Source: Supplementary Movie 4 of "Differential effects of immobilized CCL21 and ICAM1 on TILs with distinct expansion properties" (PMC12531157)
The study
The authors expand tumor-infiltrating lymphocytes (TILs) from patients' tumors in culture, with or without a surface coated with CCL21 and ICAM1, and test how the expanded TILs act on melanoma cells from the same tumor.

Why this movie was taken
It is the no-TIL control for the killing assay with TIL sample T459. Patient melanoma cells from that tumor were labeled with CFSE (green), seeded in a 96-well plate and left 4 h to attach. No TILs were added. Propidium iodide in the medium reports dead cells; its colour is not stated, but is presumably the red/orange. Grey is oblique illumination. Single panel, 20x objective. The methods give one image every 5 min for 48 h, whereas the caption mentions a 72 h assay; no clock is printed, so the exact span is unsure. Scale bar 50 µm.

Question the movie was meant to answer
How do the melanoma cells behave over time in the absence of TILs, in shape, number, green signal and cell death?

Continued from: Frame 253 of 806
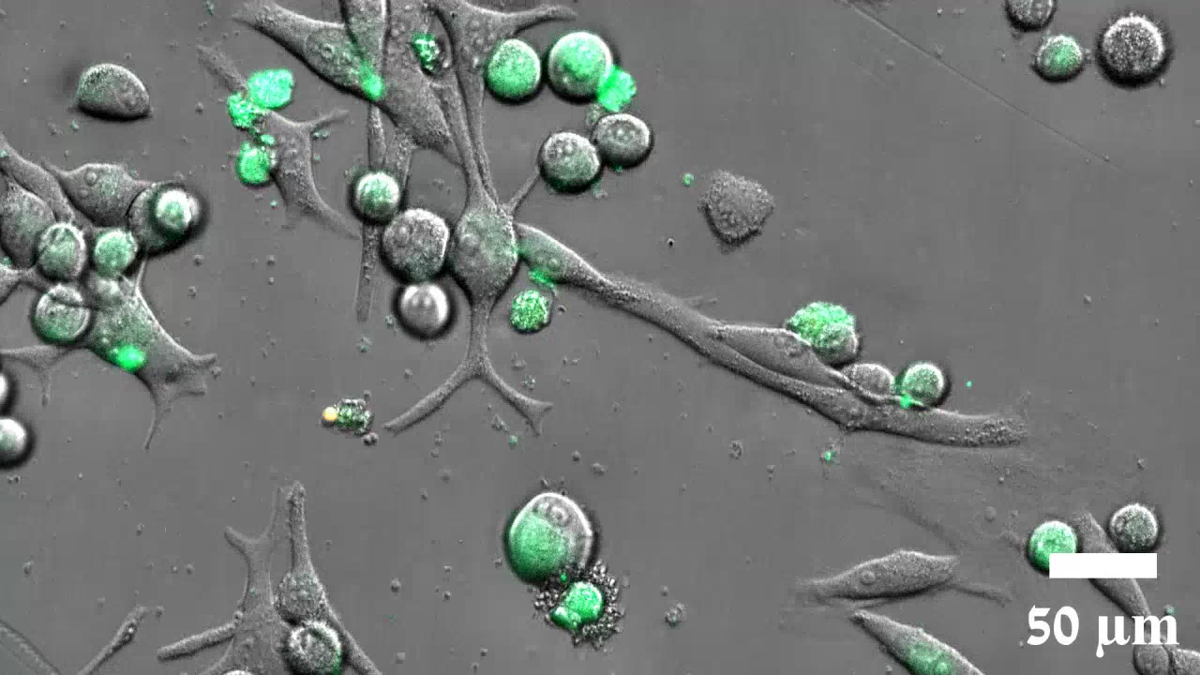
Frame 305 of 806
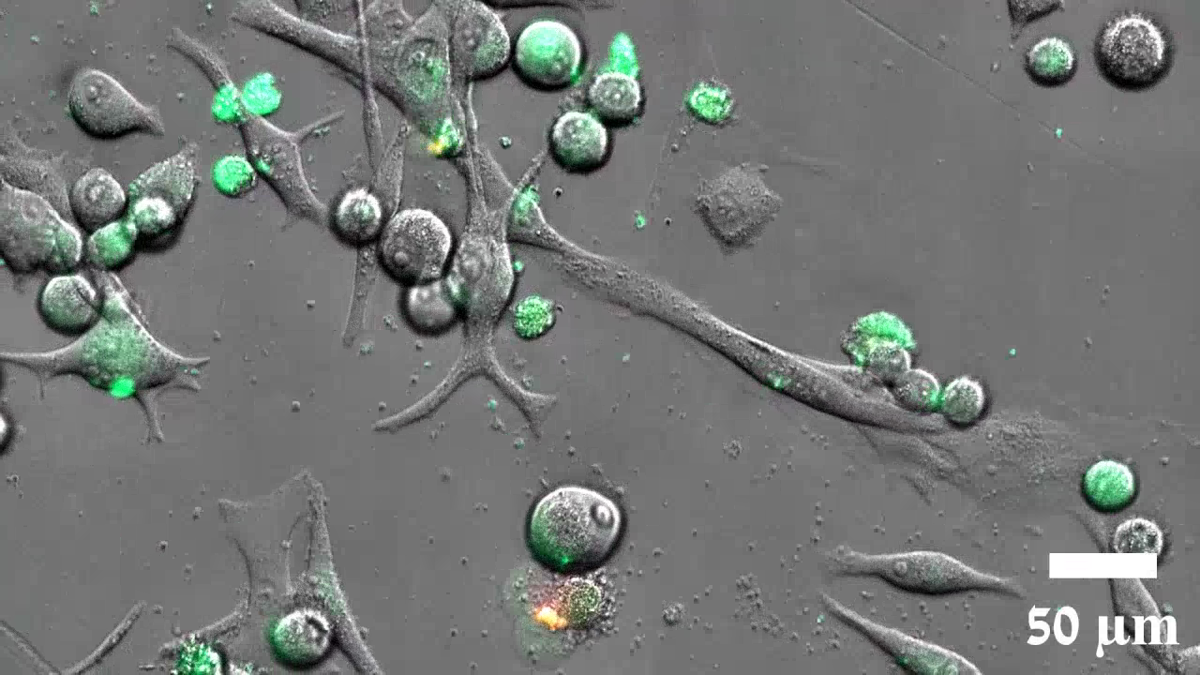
The lower cell of the long-rounded pair now completes the death it began earlier. Its shrunken core holds CFSE for about another 80 minutes, then loses over a third of the local signal within 10 minutes, and a faint haze spreads around it. Propidium iodide appears about 20 minutes after this drop, on a lobe beside the core, and keeps brightening. This sequence fits apoptosis followed by secondary membrane rupture: dye leaks out, and propidium iodide reaches nucleic acid almost five hours after blebbing began. Its partner stays unstained but dims; the large round inclusion it has shown for hours, a vacuole or the nucleus, turns toward its edge. A small granular body beside the upper spread cells also becomes propidium iodide-positive. Meanwhile, the old stained fragments drift out of view, so stained remains at any one moment undercount cumulative death.

Living cells keep remodeling. One flat cell in the left clump rounds but keeps a visible nucleus, arguing for lost adhesion over mitosis. The isolated cell above swaps its process to the opposite side, probably reversing polarity, and the lower-right spindle contracts and re-extends. I see no clear new division.

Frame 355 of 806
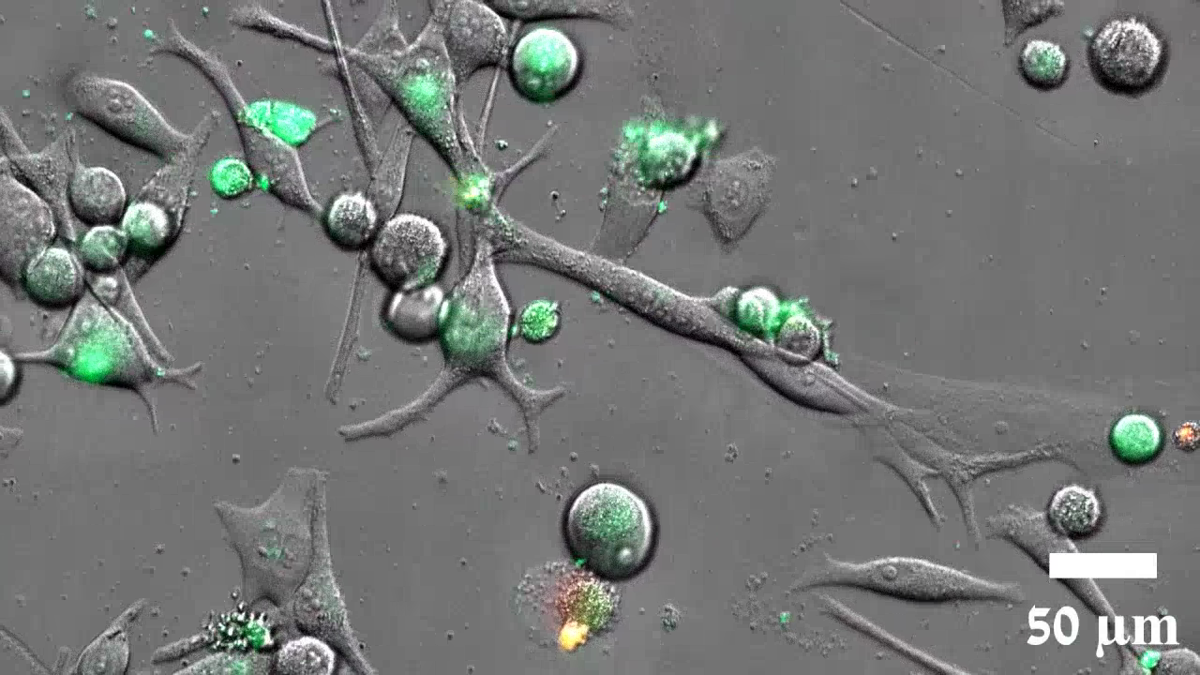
A daughter of the first division finally attaches, about 20 hours after it was born, so prolonged rounding is not a reliable sign of failing viability. The two sisters, still round beside the upper spread cells, barely change for almost three hours, then pull away from their large round neighbor. Within about an hour, the lower sister flattens into a thin sheet. New integrin contacts probably allow actin-driven spreading, while its sister and a granular CFSE-bright body, which joined earlier, ride on top. Their mother had also been round since the start, so this lineage stayed rounded for more than a day.

On the elongated cell, passengers slide some 40 µm or more back from its front. Beyond them, a branched, CFSE-poor cell emerges over the broad flat sheet; whether it is the host's remodeled front or a separate cell is unclear.

The large survivor of the long-rounded pair excludes propidium iodide and shows CFSE more evenly again, so its dimming was probably rotation or focus rather than leakage. A small propidium iodide-positive body appears at the far right edge, probably drifting in already dead. I see no clear new division.

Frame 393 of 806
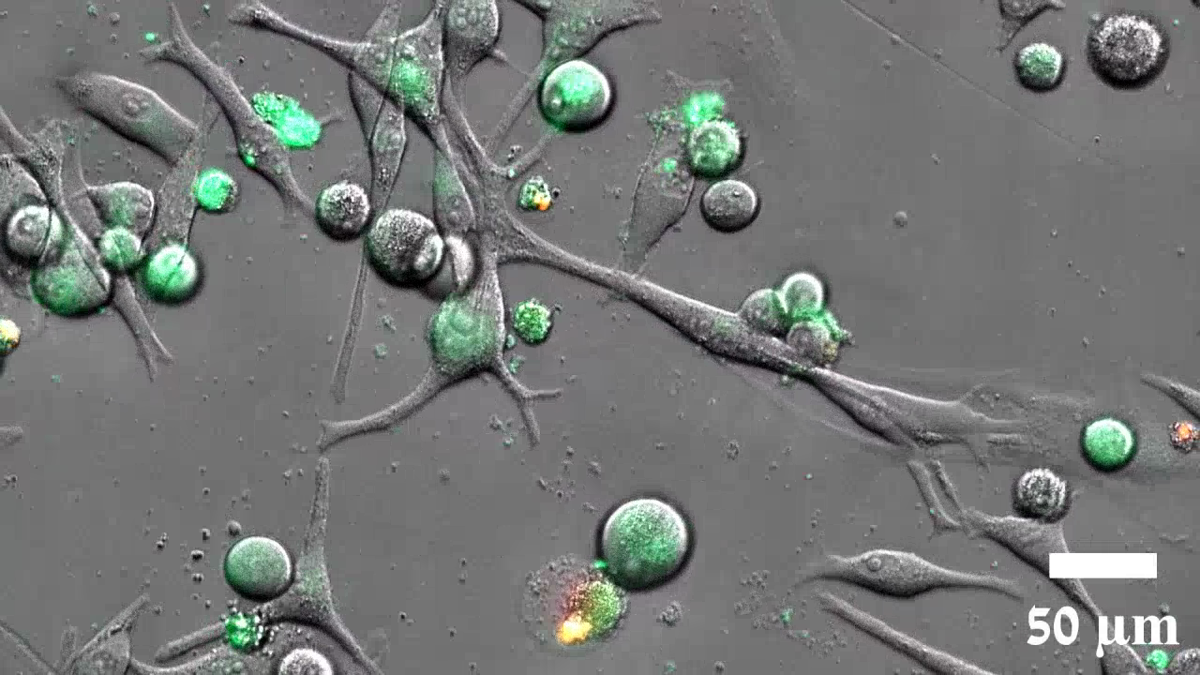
Several firmly spread cells are now rounding up, at two different speeds. A flat cell beside the granular CFSE-bright body contracts into a smooth sphere within about 30 minutes. It is the cell that lost its CFSE abruptly next to the sisters, and it has stayed attached ever since, so that loss was not death. The flat cell at the lower left, which shows several rounded, nucleus-like profiles and may be multinucleate, becomes a sphere within about 10 minutes, uncovering its neighbor's slender process. Such fast rounding fits mitotic entry, with adhesions dismantled and cortical tension raised, but abrupt loss of adhesion could look the same. Both exclude propidium iodide, and neither has visibly divided. In the left clump, the CFSE-bright cell instead withdraws its processes one by one over two to three hours while its body draws toward its neighbors, which looks more like gradual de-adhesion. A round cell above it meanwhile becomes tapered and flatter, so cells there are both gaining and losing attachment.

The small propidium iodide-positive body comes off the central cell's arm and shifts about 30 µm; its host stays spread, so the body was loosely held dead material. Another stained body appears at the left edge, where drift and local death cannot be separated.

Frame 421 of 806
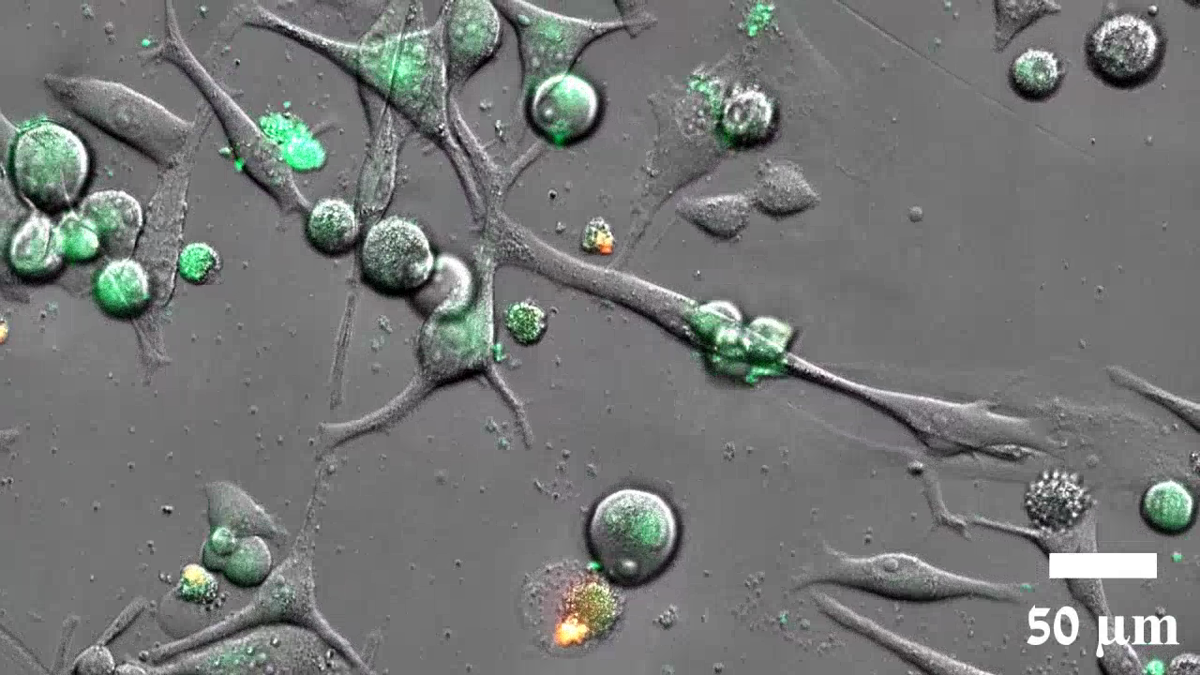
Both cells that had just rounded up were in mitosis, not merely losing adhesion. The CFSE-poor sphere at the upper right splits into two within about 20 minutes. Its daughters flatten into spindles over the next 90 minutes and still touch at their tips. This is the cell that earlier lost its CFSE, so low dye does not mean low viability.

The lower-left sphere divides unusually. Within about 20 minutes it becomes lobed and gives two large cells plus one, apparently two, smaller CFSE-labeled cells between them. No small cell lay beside the sphere just before, and its 30 µm diameter leaves about a third of its volume unaccounted for by the two 21 µm daughters. With the several nucleus-like profiles seen before rounding, this suggests a multipolar mitosis of a polyploid cell, as described in other cancer cells [PMC2289843], though spindle poles are not visible. Mainly the upper daughter has spread so far, consistent with rebuilt integrin adhesions.

Beside them, a granular CFSE-bright body dims and takes up propidium iodide within about 20 minutes while a pale bubble swells from it, another death ending in membrane rupture.

In the left clump, the CFSE-bright cell pulls its body some 50 µm toward its remaining, bleb-covered process and rounds into a large sphere. It could be de-adhering or entering mitosis. The granular body above the upper-right pair scatters into CFSE fragments without clear propidium iodide uptake, while the sheet beneath it broadens.

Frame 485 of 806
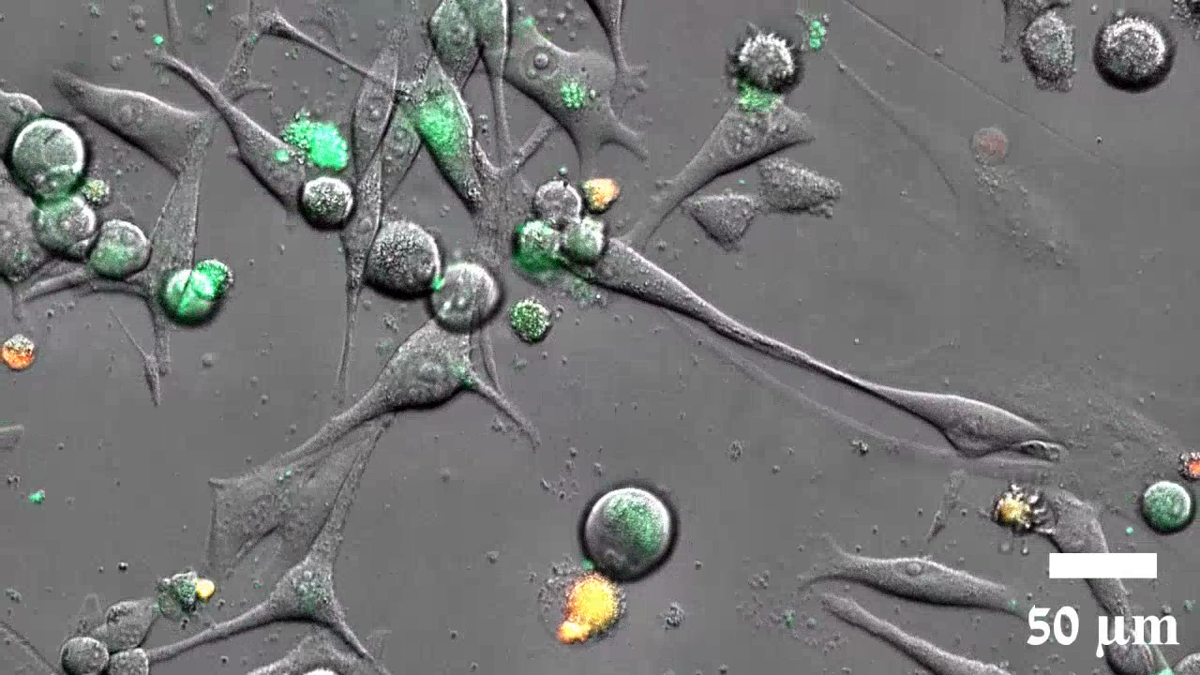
Attachment, migration and death are all continuing without TILs. At the lower left, the offspring of the unusual division all flatten: the second large daughter spreads within about half an hour of the first, and a small one spreads last, so they survive at least these hours. Together they form broad, thin sheets that reach the central cell's lower arm, consistent with actin-driven protrusion on rebuilt adhesions. The CFSE-labeled sphere near the upper cells also spreads, flattening where it sits and throwing out broad protrusions within about an hour. Its CFSE gathers in a granular cluster beside the nucleus, perhaps in lysosome-like vesicles.

The contacts at the central crossing come apart, however. The central cell loses its upper arm within about two hours, and the long cell's rear then draws back while its front barely advances. The round passengers travel about 85 µm to that rear end, perhaps on rearward cortical flow, and meet propidium iodide-positive debris.

Two more cells die. The blebbed lower-right cell condenses and takes up propidium iodide only hours later; a small CFSE-bright cell in the left clump shrinks into granules with weak staining. Both fit apoptosis with late membrane rupture. The clump's spheres remain undivided for five hours, favoring de-adhesion, though mitotic arrest is possible.

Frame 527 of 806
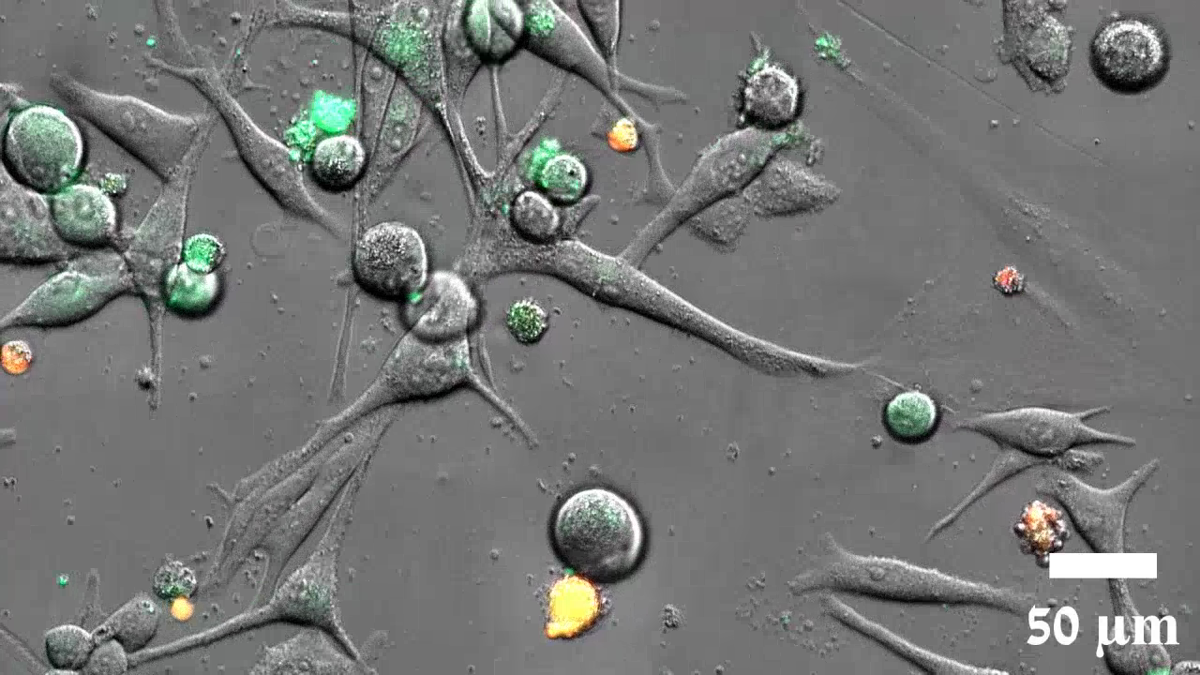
The population keeps exchanging rounded for spread states. In the left clump, one long-rounded sphere flattens into a tapered CFSE-labeled cell over about two and a half hours without dividing, which shows that it had only lost adhesion; the largest sphere stays round. Near the top, a CFSE-labeled sphere appears within the last 10 minutes over spread cells that all remain attached, so it was carried or rolled in rather than formed by one of them rounding up. The line across it matches the edge of the flat cells it rests on, so it is not evidence of a cleavage furrow.

The elongated cell loses its swollen front within about 35 minutes while a separate spindle appears just beyond, so I may have read two cells meeting end to end as one. Its rear then broadens back into the central crossing, making the earlier break in contact reversible. The lower-left daughters narrow their sheets into slender ridges, probably by actomyosin retraction.

The fragmenting lower-right cell swells into coarse, more strongly propidium iodide-positive bodies, continuing its membrane failure. A CFSE-labeled sphere and a stained body also appear farther inward on the right, so drift or transport again complicates death counts.

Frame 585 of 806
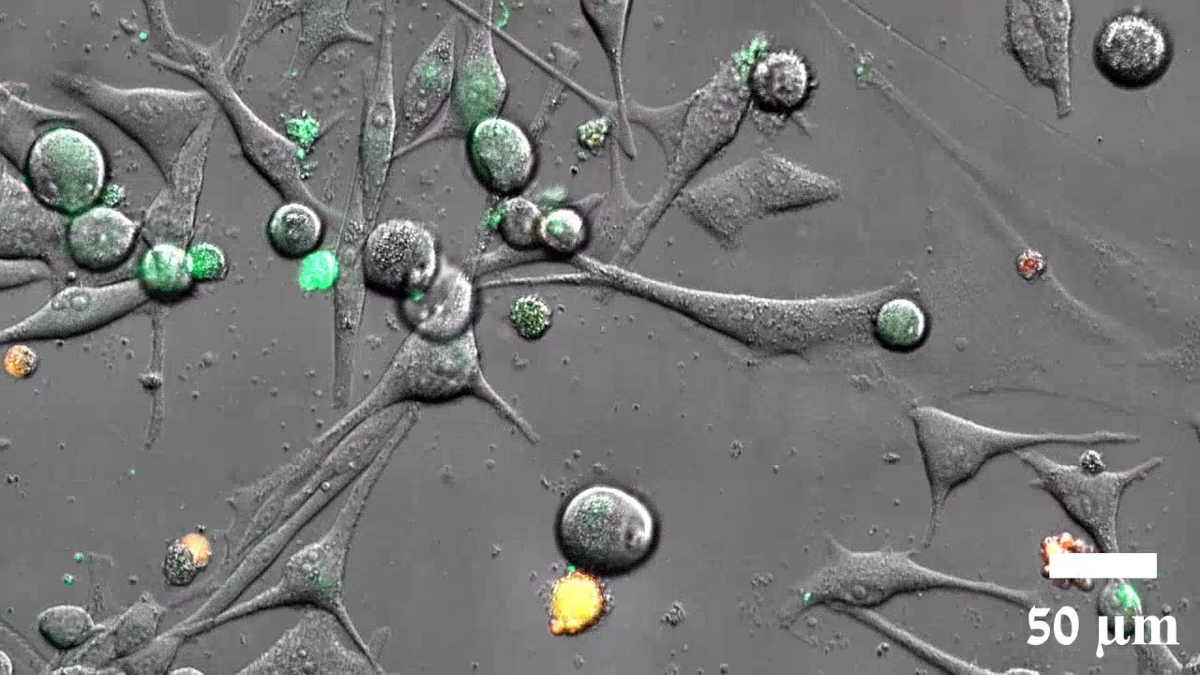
Migration dominates this interval. The elongated cell broadens its tapered front into a fan-shaped sheet and shifts its bulk forward as its rear thins into strands at the central crossing. This looks like polarized movement, with actin protrusion ahead and the rear still tethered. A CFSE-labeled sphere leaves the neighboring spindle for this front, while the spindle becomes triangular and pulls its body toward the front too.

The sphere that came in near the top slides about 55 µm down along its spread neighbors within half an hour, then stays beside the crossing for about four hours. It remains a single large, smooth, CFSE-labeled cell, so it is loosely held and has not divided.

The propidium iodide-positive lobe of a nearby dead body disappears within about 10 minutes, leaving a granular, CFSE-labeled remainder with only faint stain. Stained nuclear material can evidently break away, so dead remains do not stay marked. One small sphere at the crossing loses much of its CFSE and becomes refractile, possibly early failure or a change of focus. The left clump's largest sphere remains undivided.

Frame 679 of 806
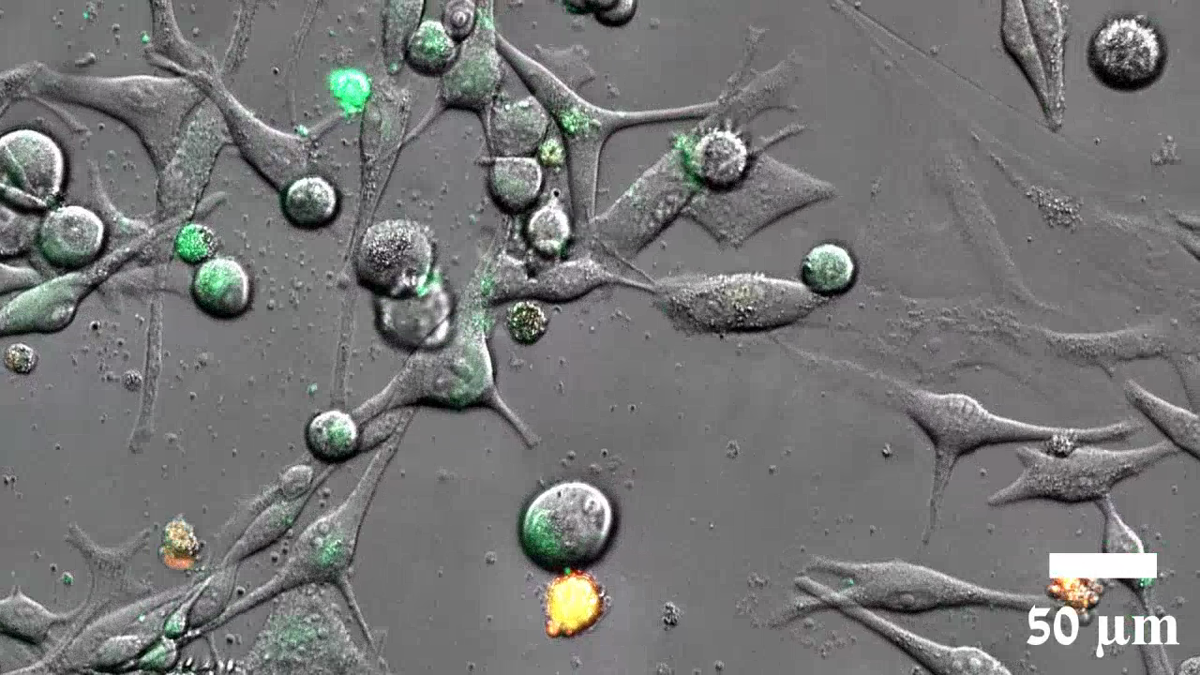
Division continues without TILs, while the elongated cell gives up its advance. The large CFSE-labeled sphere beside the crossing stretches, furrows with a ruffled surface and becomes two touching spheres within about an hour, an unmistakable cytokinesis in a cell that had been round and unattached for over six hours. One of the daughters begins to flatten by the end.

The elongated cell holds its broad front for about four hours, then withdraws it within about 80 minutes and shortens into a spindle, probably through lost adhesion and actomyosin contraction. Its CFSE-labeled passenger returns with it, some 50 µm. The material left at the crossing looks like a separate cell. The central cell regrows an upper arm there, and the CFSE-bright body rides a migrating spindle upward by about 80 µm.

Propidium iodide fades from two old bodies, so staining undercounts cumulative death. The large stained remnant of the long-rounded pair stays bright meanwhile, so bleaching alone is unlikely; loss of nucleic acid is more probable. The left clump's largest sphere remains undivided.

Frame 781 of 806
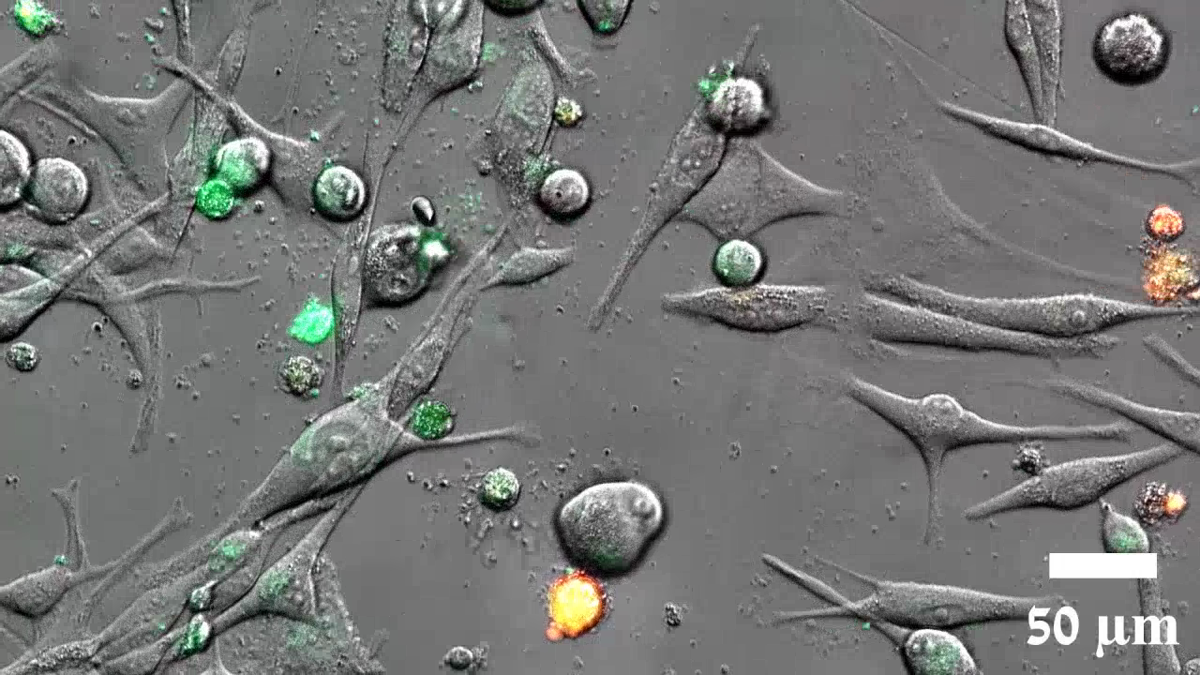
Death continues without TILs, and propidium iodide misses much of it. A smooth sphere on the central cell's lower arm breaks into blebs within about 20 minutes. Its fragments scatter, leaving a small CFSE-labeled core without clear propidium iodide staining for hours, so its membrane probably remains sealed as in early apoptosis. The lower sphere of the crossing's stacked pair collapses into refractile, CFSE-bright lumps within about 30 minutes, probably also dying, although detachment could contribute. New propidium iodide-positive bodies at the right edge arrive already stained, and an old lower-left body loses its stain. A weak granular signal in the propidium iodide range builds beside the elongated cell's nucleus, but that cell stays whole and attached, so this is probably engulfed stained debris or autofluorescent granules rather than death.

Living cells keep moving. The central cell draws its body about 60 µm toward its lower arm, leaving its side process and upper arm stretched behind. The crossing cell separates as a spindle. The spindle carrying the CFSE-bright body reverses, taking it roughly 100 µm back. Near the top, both daughters of the recent division flatten, as expected of post-mitotic respreading. The large survivor of the long-rounded pair becomes lobed but excludes propidium iodide, perhaps through weakened cortical tension or attempted spreading.

